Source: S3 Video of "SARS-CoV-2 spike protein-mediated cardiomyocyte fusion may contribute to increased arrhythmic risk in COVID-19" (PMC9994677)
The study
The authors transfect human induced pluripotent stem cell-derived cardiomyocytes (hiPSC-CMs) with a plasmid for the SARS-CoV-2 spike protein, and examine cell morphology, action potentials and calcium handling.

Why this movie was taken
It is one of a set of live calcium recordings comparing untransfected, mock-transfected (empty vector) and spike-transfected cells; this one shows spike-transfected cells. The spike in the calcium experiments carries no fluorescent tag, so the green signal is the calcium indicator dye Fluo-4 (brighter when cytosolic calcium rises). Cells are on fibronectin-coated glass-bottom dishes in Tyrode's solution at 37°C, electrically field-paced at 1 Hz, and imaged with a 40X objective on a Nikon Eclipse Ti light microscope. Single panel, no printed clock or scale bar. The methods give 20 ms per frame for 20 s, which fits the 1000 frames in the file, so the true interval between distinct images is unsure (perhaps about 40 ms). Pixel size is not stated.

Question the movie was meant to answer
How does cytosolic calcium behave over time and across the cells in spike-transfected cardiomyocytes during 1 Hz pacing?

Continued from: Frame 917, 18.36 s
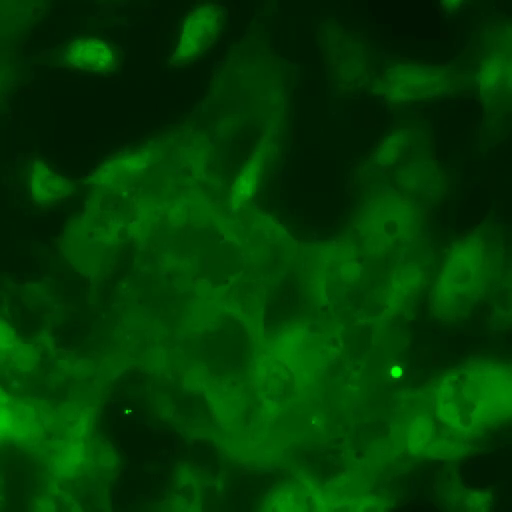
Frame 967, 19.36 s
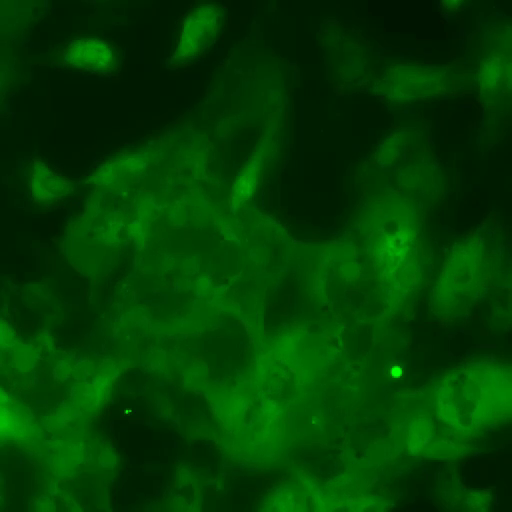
The cardiomyocytes fire a nineteenth paced transient, and a right-side region begins a large calcium rise that does not turn over. Fluo-4 is low in most of the sheet at 18.52 s and up by 18.70 s, about 1 s after the last rise. A narrow strand there brightens with the beat; signal then builds through 19.02 to 19.20 s and is still climbing at 19.36 s, as a mesh beside a dark, dye-excluding spot. It is probably the strand that released late, and far more weakly, after beats eight and seventeen. Sustained store release in that part of the sheet, or in a thin process over it, would explain the slow build-up.

The branched structure below also releases, mainly along its lower limb from about 18.9 to 19.3 s, roughly as much in that limb as after beat nine. Beside the lower-left gap, two nuclei brighten from about 18.43 s, ahead of the stimulus, then a neighbour, and then the upper strip from about 18.8 s, repeating the order seen before. The mid-sheet near the curved margin releases late as well. To the end, pacing captures the sheet while local recovery stays uneven.

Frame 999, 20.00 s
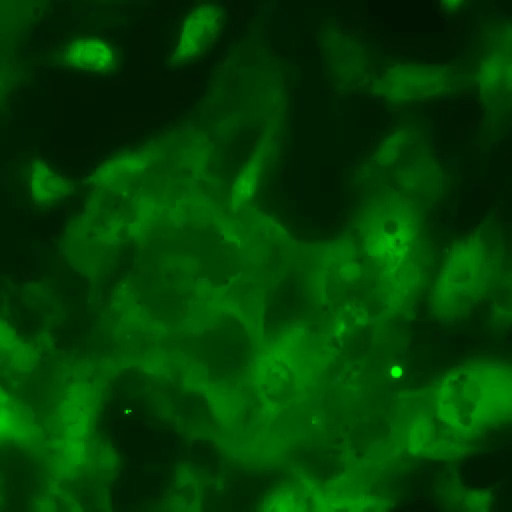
The cardiomyocytes fire a twentieth paced transient, while the right-side mesh keeps its calcium high through the whole beat. Fluo-4 is low in most of the sheet at 19.58 s and up by 19.68 s, about 1 s after the last rise. The mesh instead climbs on to a plateau near 19.7 s and holds about 95% of its rise at 20.00 s, having widened into the area around the dark spot. It no longer recovers between stimuli, so release or entry there outpaces SERCA and exchanger clearance.

The branched structure releases again, now in its upper part: spots appear by about 19.8 to 19.9 s and are brighter at 20.00 s, when the movie ends. The previous beat's release lay mainly in the lower limb, so one structure can fire on consecutive beats at different sites. That fits recovery being local to each release site rather than shared by the whole structure.

A small patch on the upper right border of the gap brightens from about 19.45 s, ahead of the sheet, suggesting local release between stimuli. The gap's left border again brightens lower down as its upper part fades. Pacing thus captures most of the sheet throughout, while local release runs on its own slower cycles.

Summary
In cardiomyocytes generally, each action potential admits calcium, which triggers sarcoplasmic reticulum release; SERCA and the sodium-calcium exchanger then clear it. Here the sheet fires 20 shared Fluo-4 transients, beginning at about 0.62 s and repeating every 1.00 s to 19.64 s. Detached and vacuolated cells follow too, so the stimulus captures most of the field. The shared transients shrink by roughly a fifth in the sheet and about a tenth in a detached cell, which bleaching or focus could explain.

The round bodies clustered in the sheet are probably nuclei in shared cytoplasm, as in syncytia, though no marker confirms it. Local release is uneven. A branched structure on the right flares strongly after beats 4, 7 and 11 and more weakly after 2, 9, 14, 17, 19 and 20. The mid-sheet releases late after beats 2, 6, 9, 14, 17 and 19. Nuclei and a strip beside the lower-left gap rise in sequence, sometimes before the stimulus. One round body there makes a single rise lasting about 3.6 s at half height, around 4.4 to 8.0 s. A right-side mesh rises from 18.7 s and is still high at 20.00 s. Delayed local release that recovers more slowly than the pacing cycle is the likeliest explanation for the repeated flares; slow clearance and contraction contribute.

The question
The movie answers partly. Cytosolic calcium rises with every stimulus in most of the field, but some regions release late, skip beats, release between beats or stay high. Frames from 3.67 to 4.33 s and 10.68 to 11.34 s show the branched structure's flare; 8.45 to 9.34 s and 12.34 to 13.35 s show stepwise rises starting before the stimulus; 18.70 to 20.00 s show the mesh. In this study's untransfected and mock recordings, one repeating beat accounts for about 99% and 97% of the signal's variation at a typical point, against about 76% here. The irregularity is therefore not seen to this extent in those controls, although smaller transients here also lower the figure and there is only one recording per condition. The movie alone cannot show that spike causes it, because spike is untagged and Fluo-4 gives no absolute calcium.

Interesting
1. The branched structure often rests after a flare, but it fires after both beats 19 and 20, first in its lower limb and then in its upper part, and its starting site changes between beats. Recovery is probably local to each release site. Confidence: high for timing, low for mechanism. Test: vary pacing rate; apply caffeine, ryanodine receptor or IP3 receptor blockers.

2. The strip beside the gap releases late after beats 3, 5, 7, 9, 11 and 13, then after 16 and 19, and is often preceded by nearby nuclei. A wave in shared cytoplasm, a signal between cells or separate releases could explain this. Confidence: high for the order, low for the route. Test: membrane and nuclear stains, gap junction or purinergic blockers, and recording without pacing.

3. The right-side mesh and the slow round body both ignore the pacing cycle once calcium is high. Another spike-transfected recording from this study shows a nuclear cluster staying raised over several beats, so the mesh may be the start of such an event; the round body may be a non-myocyte. Confidence: low. Test: longer recordings, then troponin, vimentin and spike staining of the same field.

